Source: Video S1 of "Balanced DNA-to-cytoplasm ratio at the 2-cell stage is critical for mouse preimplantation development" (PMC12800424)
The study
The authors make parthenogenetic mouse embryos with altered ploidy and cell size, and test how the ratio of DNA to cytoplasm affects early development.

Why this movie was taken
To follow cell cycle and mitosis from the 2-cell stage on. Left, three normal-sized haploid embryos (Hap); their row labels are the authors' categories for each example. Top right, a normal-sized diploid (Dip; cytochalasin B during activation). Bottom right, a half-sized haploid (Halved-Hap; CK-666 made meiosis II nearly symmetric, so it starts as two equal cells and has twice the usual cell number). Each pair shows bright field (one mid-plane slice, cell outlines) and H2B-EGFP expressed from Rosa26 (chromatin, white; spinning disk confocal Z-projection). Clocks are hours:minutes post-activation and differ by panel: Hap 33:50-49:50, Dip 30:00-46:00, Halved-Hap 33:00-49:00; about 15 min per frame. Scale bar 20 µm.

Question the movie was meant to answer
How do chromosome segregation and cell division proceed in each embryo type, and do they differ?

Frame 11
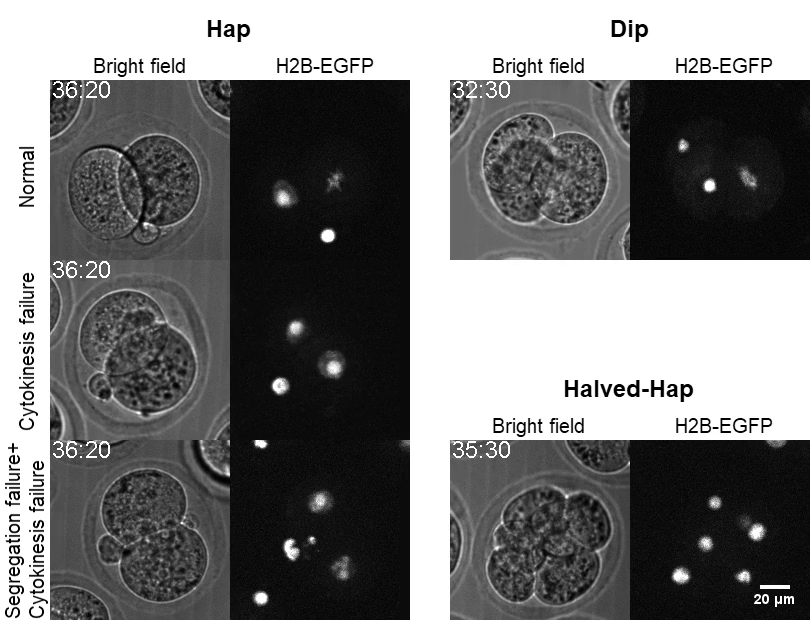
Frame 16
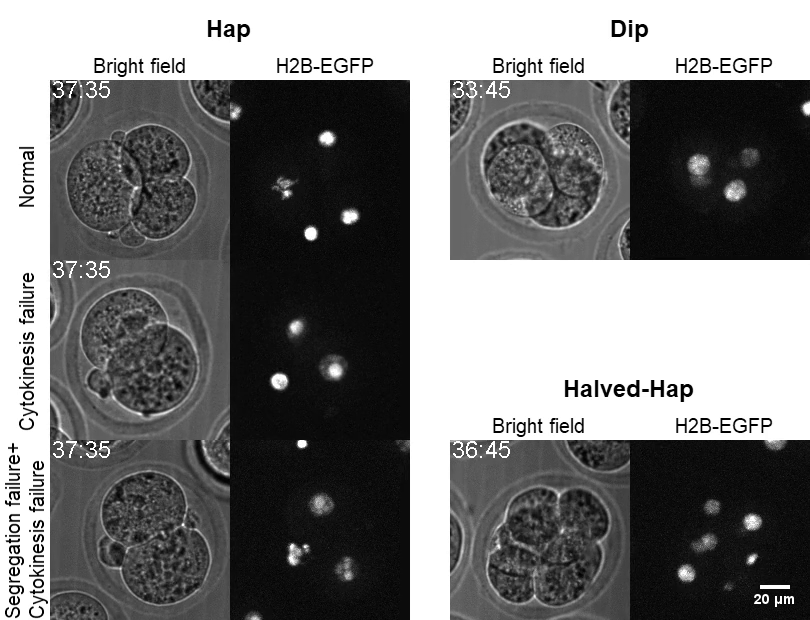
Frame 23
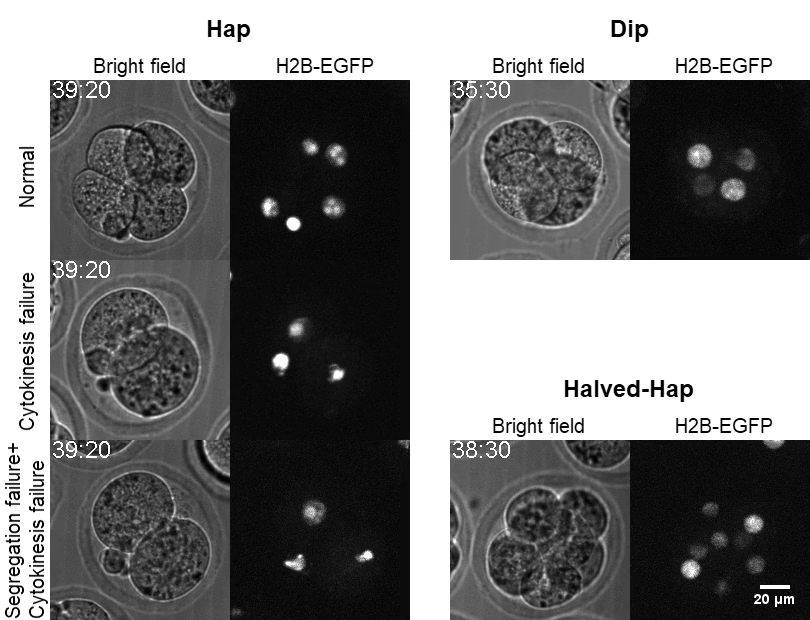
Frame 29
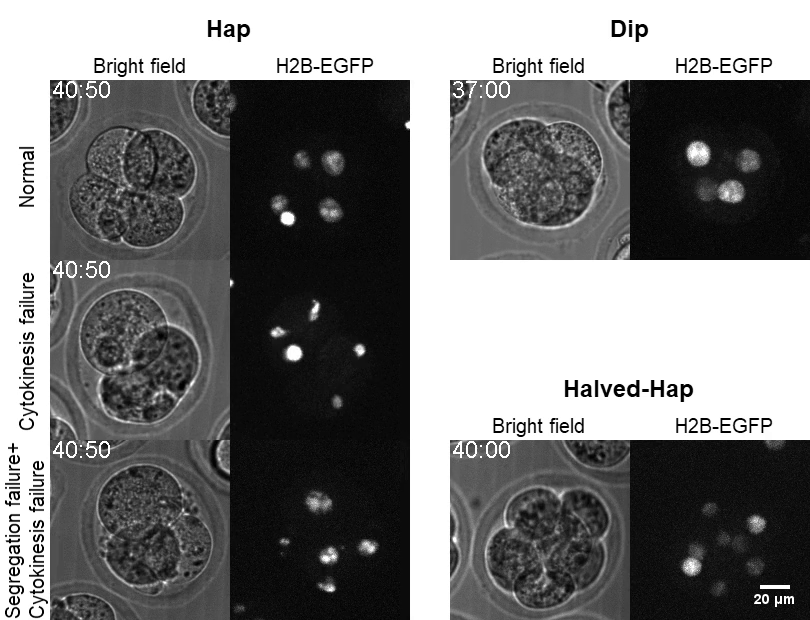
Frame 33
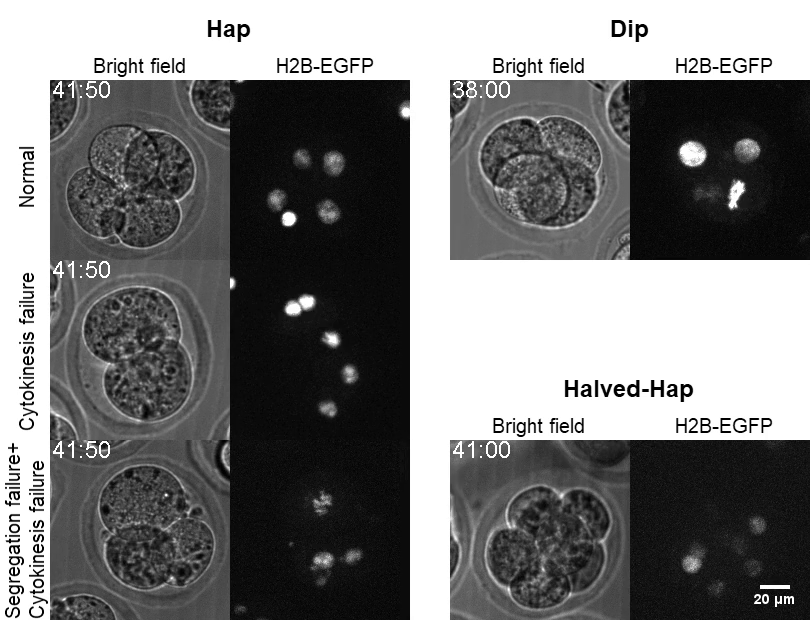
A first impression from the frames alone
The diploid appears to run its whole programme about twice as fast as the haploids, interphase and mitosis alike. Seen: by its printed clock the Dip divides at 32:15-32:45, 37:45-39:15 and 43:45-45:15. Its 4-cell and 8-cell stages therefore last about 5-6 h and 5 h, against about 12 h between the corresponding divisions of the Hap and Halved-Hap. One Dip cell goes from star-like cluster to separated sets in about 30 min, whereas full-sized Hap blastomeres take about 60-90 min. Nuclear re-expansion and compaction are also fast. Inference: if the true Dip interval were about 30 min, the stages would become about 11 h and 10-11 h and that mitosis about 60 min. These would fit the roughly 12 and 11 h stages noted for the study's tetraploid. A uniform twofold factor across unrelated processes suggests a sampling or clock difference more than a ploidy effect. If the clock is correct, a diploid parthenote with unusually short cycles would be remarkable. The Halved-Hap aligns and separates chromosomes in about 30 min, so mitotic duration alone does not settle it.

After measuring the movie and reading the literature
One diploid panel's clock is probably wrong
The one diploid embryo in this movie seems to develop about twice as fast as the haploids, but the paper's own counts of diploid embryos contradict the clock printed on that panel, and about 30 minutes per frame instead of 15 fits most of the evidence.

The test that would settle this, raw timestamps, cannot be run here, and the paper offers only one long diploid recording. The claim is therefore about one panel.

The first reader saw the diploid embryo divide about twice as often as the haploids and suspected the clock. The observation holds. Every Dip label steps by 15 min and no frame is repeated. First anaphases fall at frames 11, 34 and 57, so both of two cycles last 23 frames, 5.75 h as printed. One Halved-Hap cycle takes 51-52 frames and one Hap cycle about 49.

The paper's own counts contradict that clock. In Fig 2A, about 95% of 72 diploids are at the 4-cell stage at 44-48 h after activation and none is visibly further on (text). The movie embryo has 8 cells at a printed 39 h and about 15 nuclei at 45 h. None of about 22 plotted diploids in Fig S2B enters the second mitosis before about 33.2 h; this one is condensed at a printed 32:00. Morulae are scored at about 72 h; this embryo is compacted at 41-43 h.

At 30 min per frame, mitotic entry becomes 34:00-34:30, within the plotted range. First anaphases become 35:00, 46:30 and 58:00, close to the single Doubled-Tet embryo in Video S4 at 34:30, 47:00 and about 58:15. One 1G2-D/C0.5 embryo in Video S6 also has a 4-cell stage of about 12.5 h. Neither is a normal-sized diploid.

Several measurements do not help or go the other way. The two Dip second mitoses take about two frames from nuclear breakdown to anaphase. As printed that is 30 min, the commonest diploid value in Fig S2C (about 8 of 22 points, against 3 at 60 min). Fig 3A, Video S2 and an independent study give about 45-76 min. Nuclear re-expansion fits a longer interval, but two Hap nuclei at 15 min come close. Bright-field correlation and brightness were uninformative. The corrected 4-to-8 division, 46:30-48:00, is also slightly early for Fig 2A.

Seen: one panel's clock disagrees with the paper's population data. Inferred: a factor near two, and that alternate timepoints were dropped; Methods give intervals only up to 15 min. The plotted statistics probably do not use this embryo with its printed time, since 32:00 lies outside the points. This is most likely a labelling or sampling error, useful as a correction and not a biological finding.

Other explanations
- Real acceleration in diploid parthenotes, about 2%: against Fig 2A (0 visible 5-8-cell Dip of 72), Fig S2B (Dip and Halved-Hap NEBD not significantly different) and day-3 morula timing. For: ordinary printed mitotic duration.
- One exceptionally fast embryo, about 3%: needs two successive halved cycles and a NEBD earlier than any plotted Dip; not strictly excluded.
- Uneven sampling or splicing within the panel: a variant of the time-axis error, about 5% of the total; no repeated frames, and the two cycles have equal frame counts.
- Hap and Halved-Hap clocks wrong instead, about 1%: Fig 2D stills (36:00, 37:00, 37:30, 41:45) match the Hap movie clock to about 5 min, and mmc5 and mmc7 agree with it.
- Wrong start time only, about 1%: cannot change the 23-frame intervals.

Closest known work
Nearest, opened: PMC12800424 (source). Same embryo types and stages; its counts put Dip at 4 cells at 44-48 hpa, which conflicts with the movie clock. Left as new: only the mismatch between one panel's clock and those counts, not a biological result. PMC5575289 (opened): 2-cell mouse blastomeres take a median 57-76.5 min from NEBD to anaphase, nearer the corrected 60 min than the printed 30, though in mRNA-injected embryos, and the source's own S2C points the other way. PMC5484709 (abstract only): failed cytokinesis in human haploid parthenotes, not cycle timing. Searches returned no paper reporting 5-6 h 4-cell or 8-cell cycles in mouse; coverage is limited to openly licensed titles and abstracts.

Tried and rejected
- Bright-field correlation as an independent clock: Dip 0.64 at lag 1 against 0.66-0.83 elsewhere; Hap Normal (0.66) is nearly the same, so it gives no support.
- H2B-EGFP accumulation: Dip rises about 12-fold over 65 frames, Doubled-Tet about 2-fold in 31 h; expression and display not comparable.
- Nuclear re-expansion calibrated on mmc4 Dip at 2.5 min (about 82-87 px at 10-15 min apart from one 66-72 px nucleus, 128-136 at 30 min, 184-207 at 45 min): fits 30 min, but Hap at 15 min reaches 1.9-fold in one frame.
- Mitotic duration: leans against the correction in Fig S2C, for it in PMC5575289 and in mmc3 and Fig 3A (45-60 min), so not used.

